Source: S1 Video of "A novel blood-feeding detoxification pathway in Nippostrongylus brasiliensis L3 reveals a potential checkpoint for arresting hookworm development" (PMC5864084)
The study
The authors work with Nippostrongylus brasiliensis, a nematode of rodents used as a laboratory model for human hookworm. They ask whether this worm feeds on blood, at which stages of its life cycle, and what blood components do to its development.

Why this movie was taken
It is part of the feeding tests on infective third-stage larvae (iL3). Isolated red blood cells were stained with PKH26, a fluorescent cell membrane dye (shown red), and co-cultured with the larvae in vitro at 1x10^8 cells per 1500 larvae for 24 hours. Larvae were then filmed by wide-field imaging to look at internal fluorescence. The main text calls this intravital imaging. Single panel; faint larval outlines are also visible, but how they were imaged is not stated. No drug or antibody treatment is mentioned. 112 frames; no clock or scale bar is visible in the frames seen, and the frame interval and scale are not given.

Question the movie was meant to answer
Where is the red-cell label relative to the larvae, and does its distribution change over time?

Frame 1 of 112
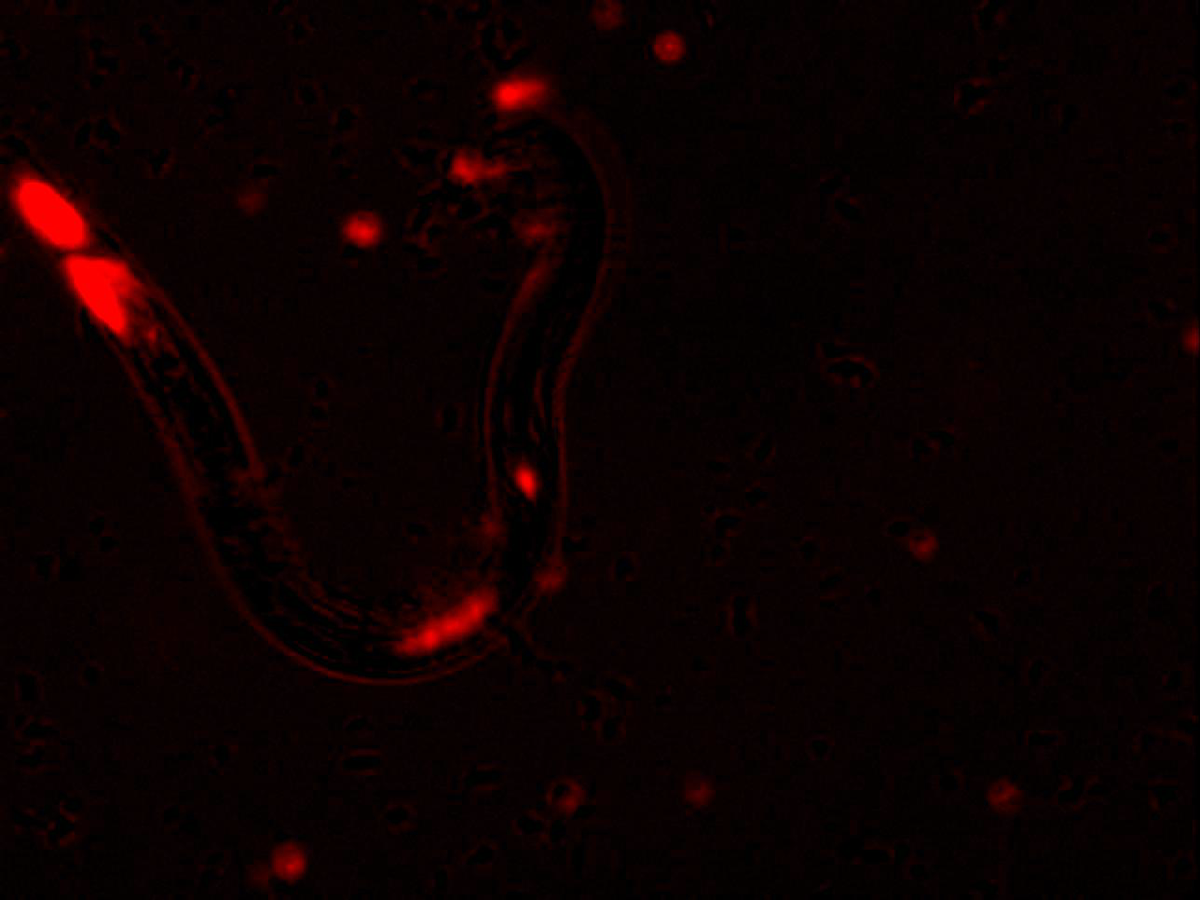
A third-stage hookworm-like larva lies bent among red blood cells, and the question is whether it has swallowed any. A feeding nematode draws food in through the mouth with its muscular pharynx and pushes it through a valve into a straight intestine. Infective larvae normally live on stored reserves and resume feeding only after receiving host cues, so red-cell material in the gut would mean that ingestion has begun. PKH26 sits in lipid membrane, so it reports red-cell membrane or dye derived from it, not haemoglobin or digestion.

After the co-culture, scattered round labelled cells remain free in the medium. Label associated with the larva is patchy: two intense, elongated masses separated by a narrow gap near one end, a streak lying along the body at the bend, and a small spot between the body walls further along. The masses far outshine single free cells, so they probably hold concentrated membrane or dye from many cells. The elongated shapes aligned with the body suggest material confined in the gut, but I cannot tell head from tail here. Wide-field imaging also cannot exclude cells stuck to the surface, and dye transfer to larval lipids or gut autofluorescence remains possible. Whether the label moves with the body or along it should help separate these.

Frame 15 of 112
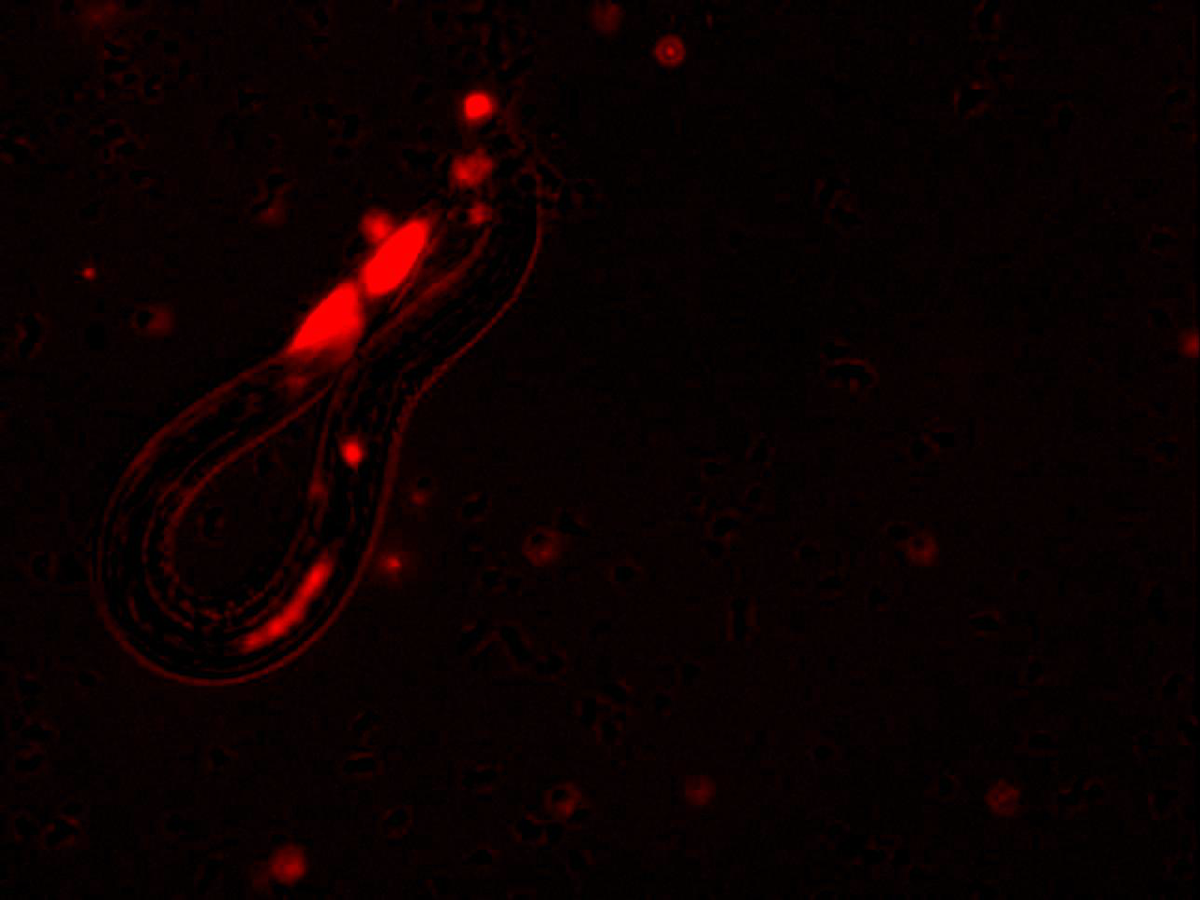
The larva is actively bending, and its label rides along with the tissue. Longitudinal body-wall muscles probably shorten on one side and then the other against the pressurised body cavity, as in other nematodes. The bends open and then curl the body into a near-closed loop, while most free red cells stay put, so this is the larva's own movement rather than flow.

The small spot, the streak and the paired masses keep their order. The streak stays between the body walls and curves with them as the bend shifts past it, which favours material held in the gut over loose cells lying above or below. The spacing is not quite fixed: the gap between streak and small spot narrows from about two body widths to about one and a half, a hint that soft material can slip lengthwise, although curvature makes a small change hard to read. The masses hinge at their narrow gap, so they may be separate packets.

A labelled spot also travels with the opposite tip. The end beyond the masses seems to taper finely, so it may be the tail, making the spotted tip the head. That spot could be at the mouth or merely stuck outside.

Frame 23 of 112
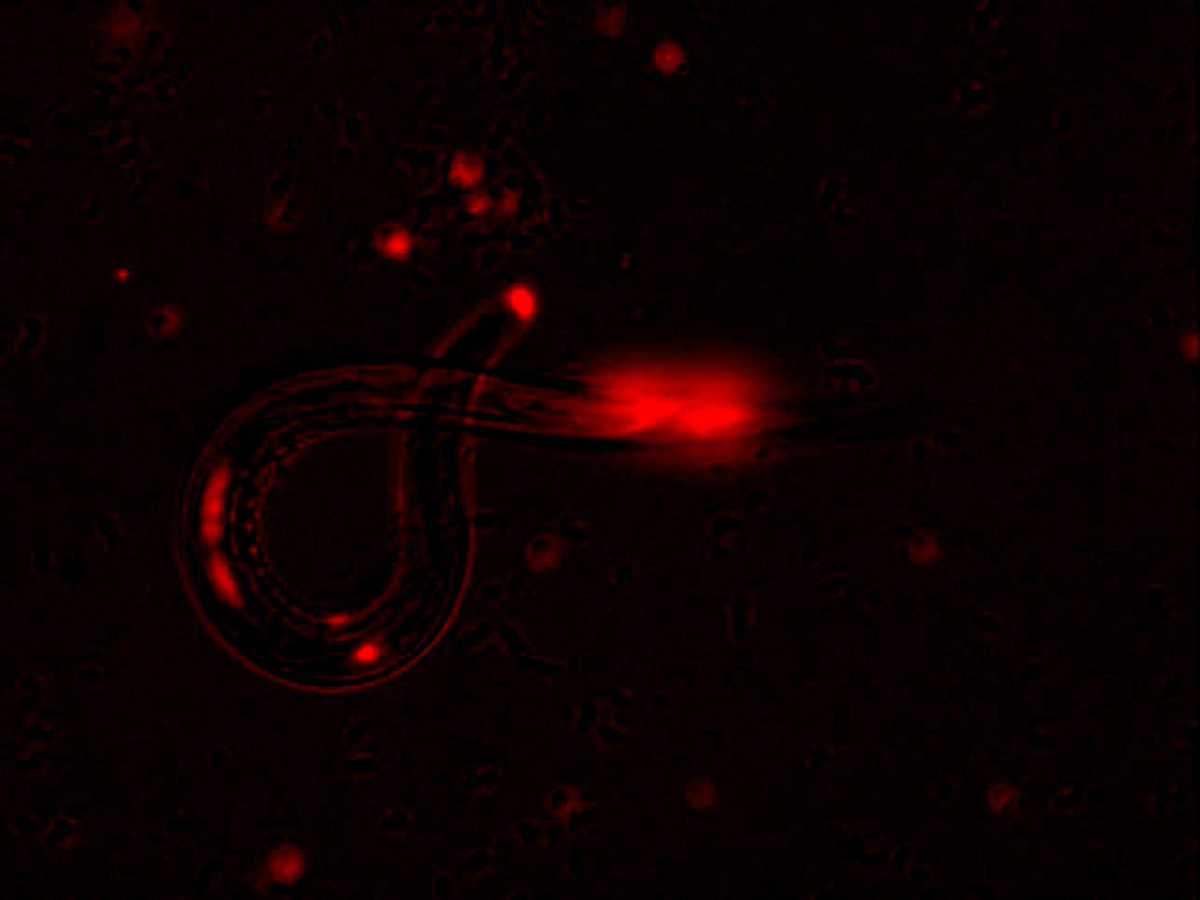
The larva slides along its own curve while the end carrying the paired masses swings over the body, turning the loop into a crossed coil. The masses' end leads, and the spotted tip is drawn back from a cluster of free cells. If that tip is the head, as I guessed, the larva is backing up, so this movement does not settle which end is which.

The sliding helps separate bound label from bystanders. The tip spot leaves with the tip, while the round cell beside the masses and the cells near the tip stay behind. The small spot and streak travel round the loop together in the same order, so the body carries them, but the gap between them widens again from about one and a half to two body widths. Modest lengthwise slip of soft contents would do this; label fixed to the surface should not. The streak remains between the walls and now shows a gap, perhaps packets in a narrow lumen parted by bending. The masses blur because that end has probably lifted out of focus, not because dye has spread. Firm surface attachment remains possible for them and for the tip spot.

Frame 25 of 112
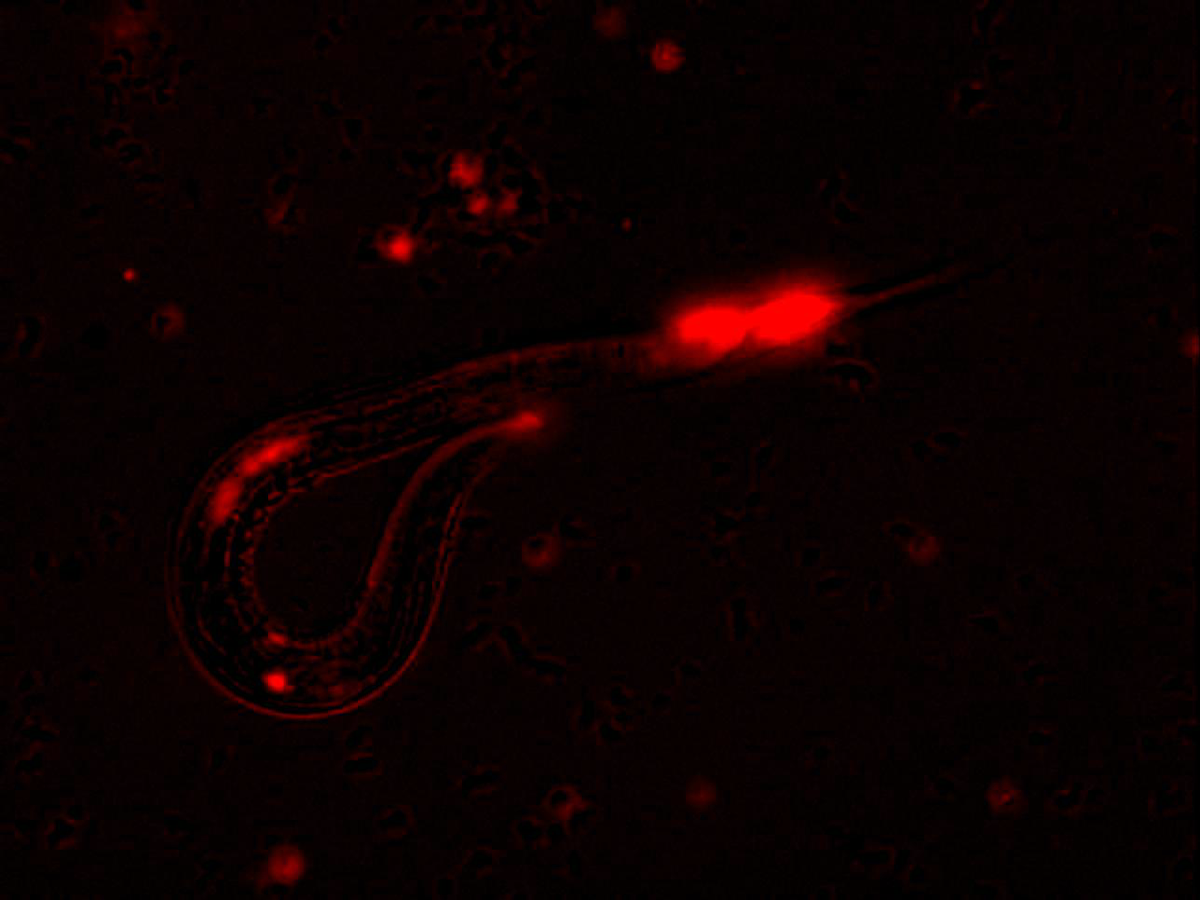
The larva uncrosses its coil by sliding toward the end that carries the paired masses and drawing the spotted tip back across the body to the inner side. The loop stays roughly in place while the streak and small spots travel around it, so the body is following its own curve, probably driven by a passing wave of body-wall muscle contraction. If the spotted tip is the head, this is still backward movement.

The masses sharpen again into two bodies, which supports the focus explanation and argues against dye spreading. A fine, tapering extension shows clearly beyond them, strengthening the guess that this is the tail, though a loose retained sheath could look similar.

The streak and the brighter small spot stay well inside the body walls, as gut contents should, and the gap between them widens further, to about two and a half body widths, so the slip between them continues. A fainter companion spot lies at the inner body edge, so it may be attached to the surface. The tip's label remains but looks dimmer, probably from tilt or defocus. Nothing shows swallowing.

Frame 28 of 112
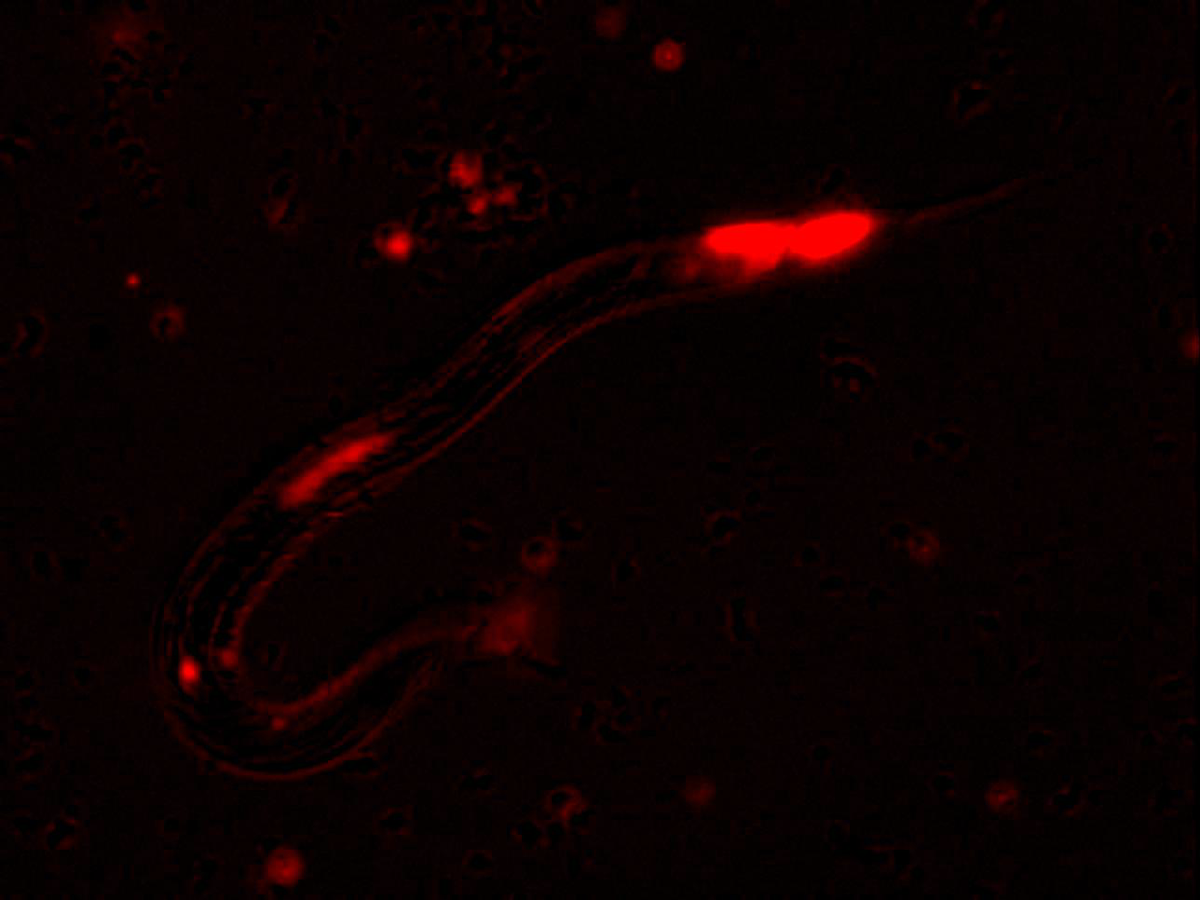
The larva opens its loop into a shallow S, probably as body-wall muscles relax at the old bend and a new bend forms nearer the spotted tip. The masses' end advances and the tip flicks away from it, mostly in one late, fast movement. The body still slides toward the masses' end, so it would be backing up if the spotted tip is the head.

As the streak leaves the bend, its gap closes into a nearly continuous band. That fits soft material in a flexible gut lumen, parted by curvature and rejoined on straightening, although tilt could hide a gap. The streak now lies nearly three body widths from the small spot, almost twice the gap at frame 15, while the distance from masses to small spot has changed little. Bending alone hardly explains that on this gently curved stretch, so the streak has probably slipped along a lumen toward the masses. The tip's label smears and then recovers during the swing, so its dimming reflects motion or focus rather than lost dye. It is firmly held, but may be inside or stuck outside.

The masses seem to lie toward one body wall, which keeps surface attachment possible there.

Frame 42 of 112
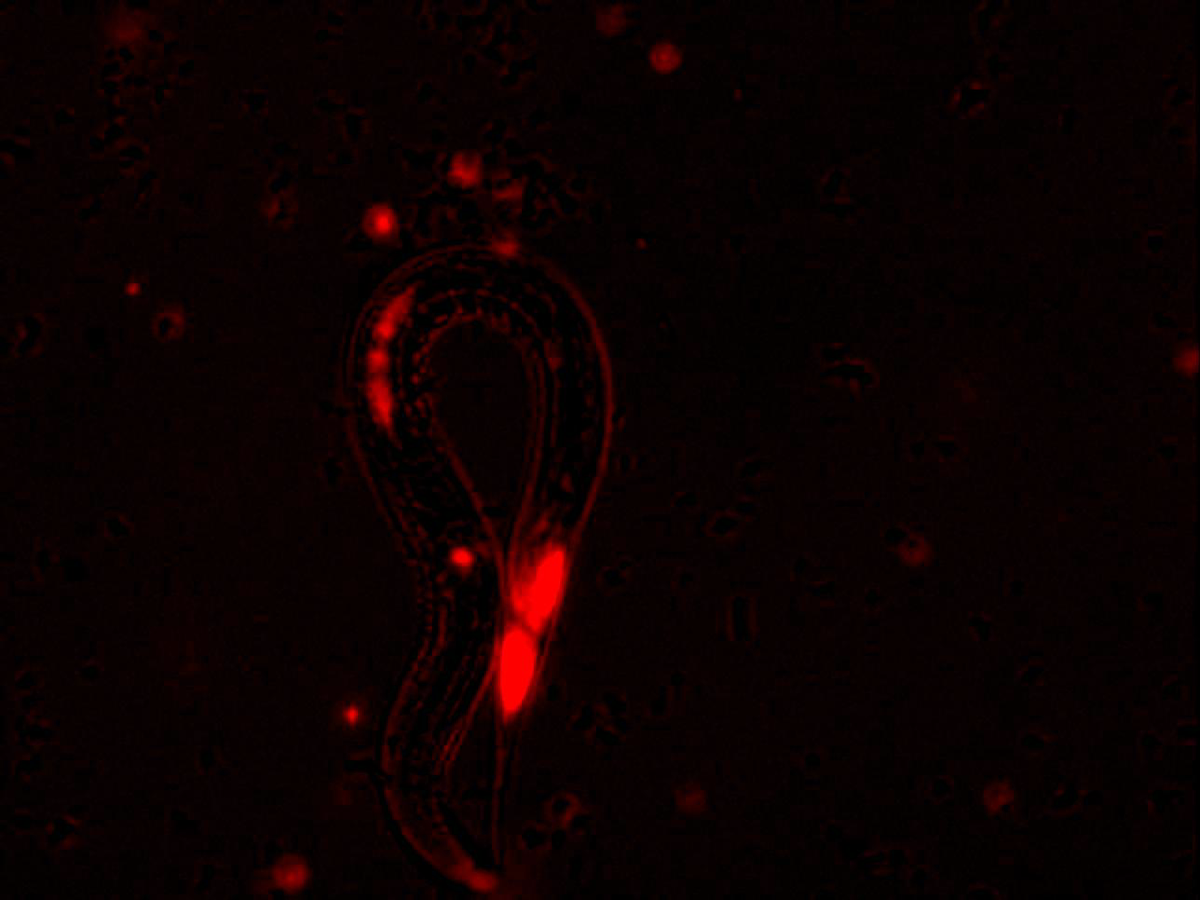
The larva throws a new bend behind its paired masses, swinging that end around until the body closes into a teardrop loop. The new bend curves to the same side as the old one, which slips toward the spotted tip and shallows. Body-wall contraction is therefore probably being renewed at the masses' end and passing tipward, the pattern that would reverse the larva if that end is the tail.

The gap between streak and small spot narrows again, from nearly three body widths to a little over two, so the earlier slip is partly reversed. Contents shuttling to and fro in a lumen would do this; there is no sign of net transport. The streak breaks into beads as the bend reaches it, again suggesting soft packets in a flexible lumen. With the end in focus, the masses hinge at their gap and now appear to lie between the body outlines, weakening my surface-attachment concern, though label trapped under a retained sheath could look alike. A faint spot near the tip-side bend is left outside as the body slides past, so it was probably loose.

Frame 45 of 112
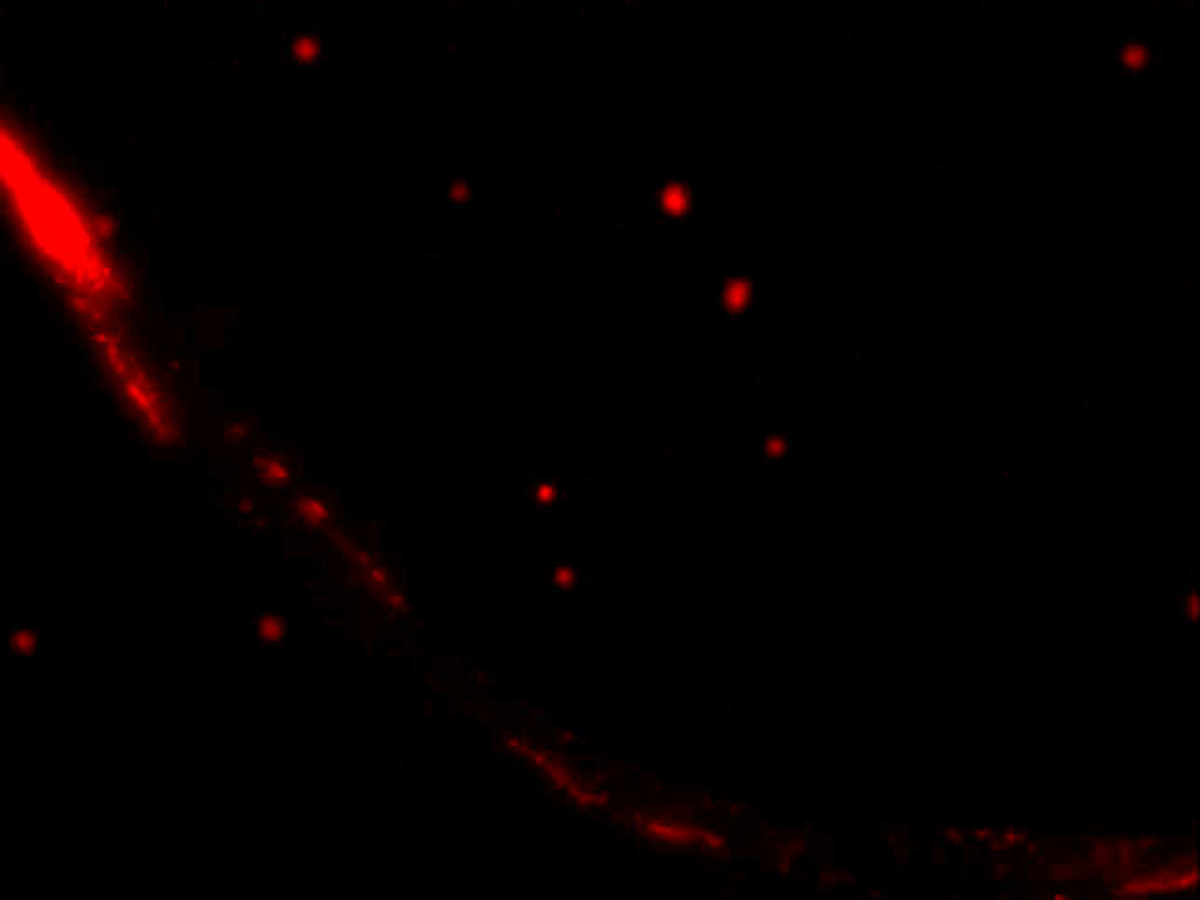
The larva's last movement continues the earlier slide toward the paired masses, while the spotted tip whips outward past them and a loose cell shifts as the body sweeps by. The streak and small spot travel round the bend in unchanged order, but the gap between them shrinks further, to under two body widths, as the streak lengthens and parts into pieces. Muscle is therefore moving the whole body while soft contents shift a little within it, back toward where they lay before.

The recording then cuts to a different field, probably another larva, so the new label pattern is not redistribution in the first. Here PKH26 marks a broken, granular line along a long, shallow curve, with one very intense mass and much fainter segments beyond it. A narrow gut holding membrane fragments or transferred dye could produce such a line, and it would suggest uneven filling. But the body walls are barely visible, so I cannot place it in the lumen; the wider granular band at the far end could instead be gut-cell autofluorescence or surface-bound label. The free cells remain round and discrete, unlike this fragmented material.

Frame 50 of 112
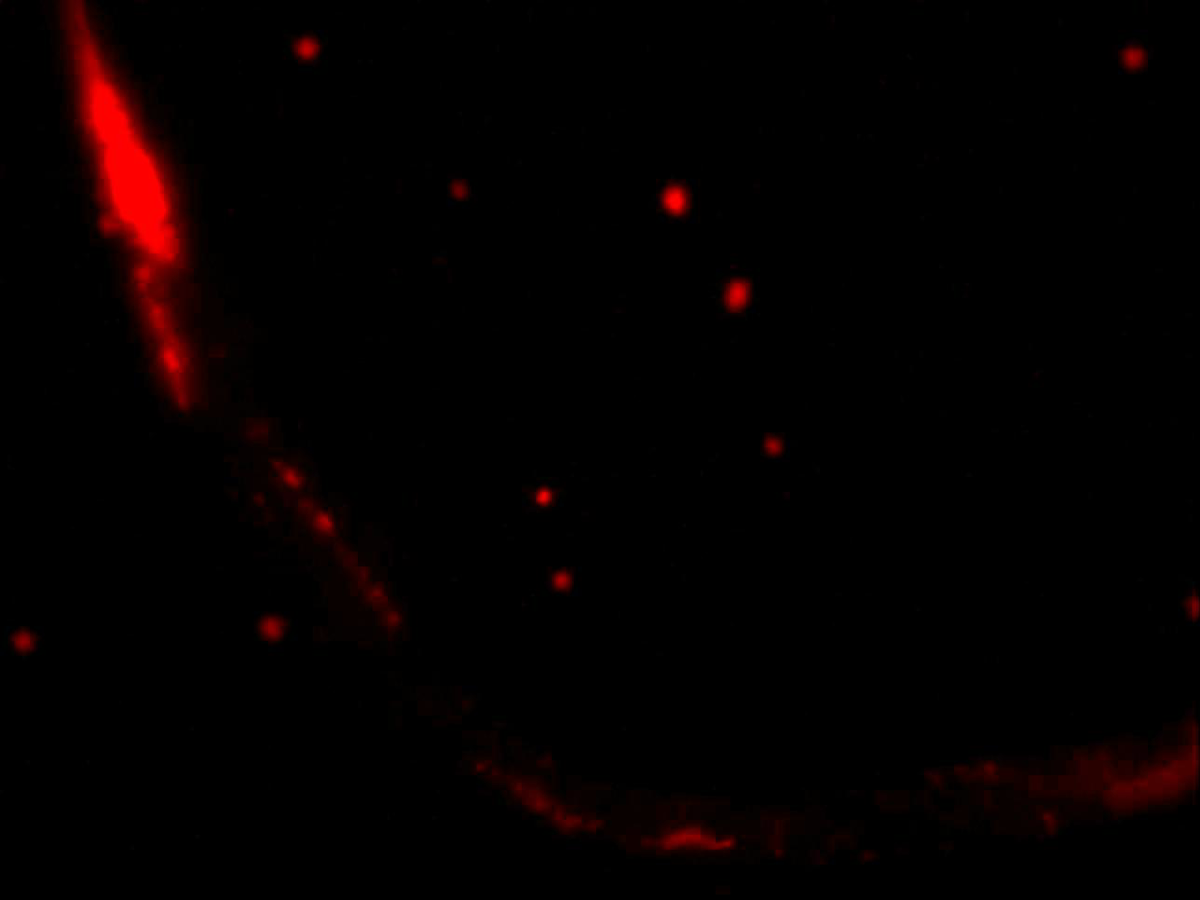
The larva holds almost still, then deepens its curve into a broad U, with most of the movement in one late, fast step. Both visible stretches swing toward the inside of the bend while free cells stay put, so body-wall muscle on the concave side has probably shortened.

The intense mass, its granular trailing segment, the beads and the fainter streaks shift together in the same order with roughly the same spacing. This ties the broken line to one larva and fits packets held along a gut, although firmly attached surface label would ride along too. I see no clear gut transport.

The small round body beside the mass stays in place as the mass sweeps across it, ending on the opposite side. It is therefore probably a loose red cell above or below the larva, showing how wide-field overlap can mimic association. The mass itself moves with the body and tapers along it, as confined material would. The wider far band lifts and blurs, probably through defocus; its location remains uncertain.

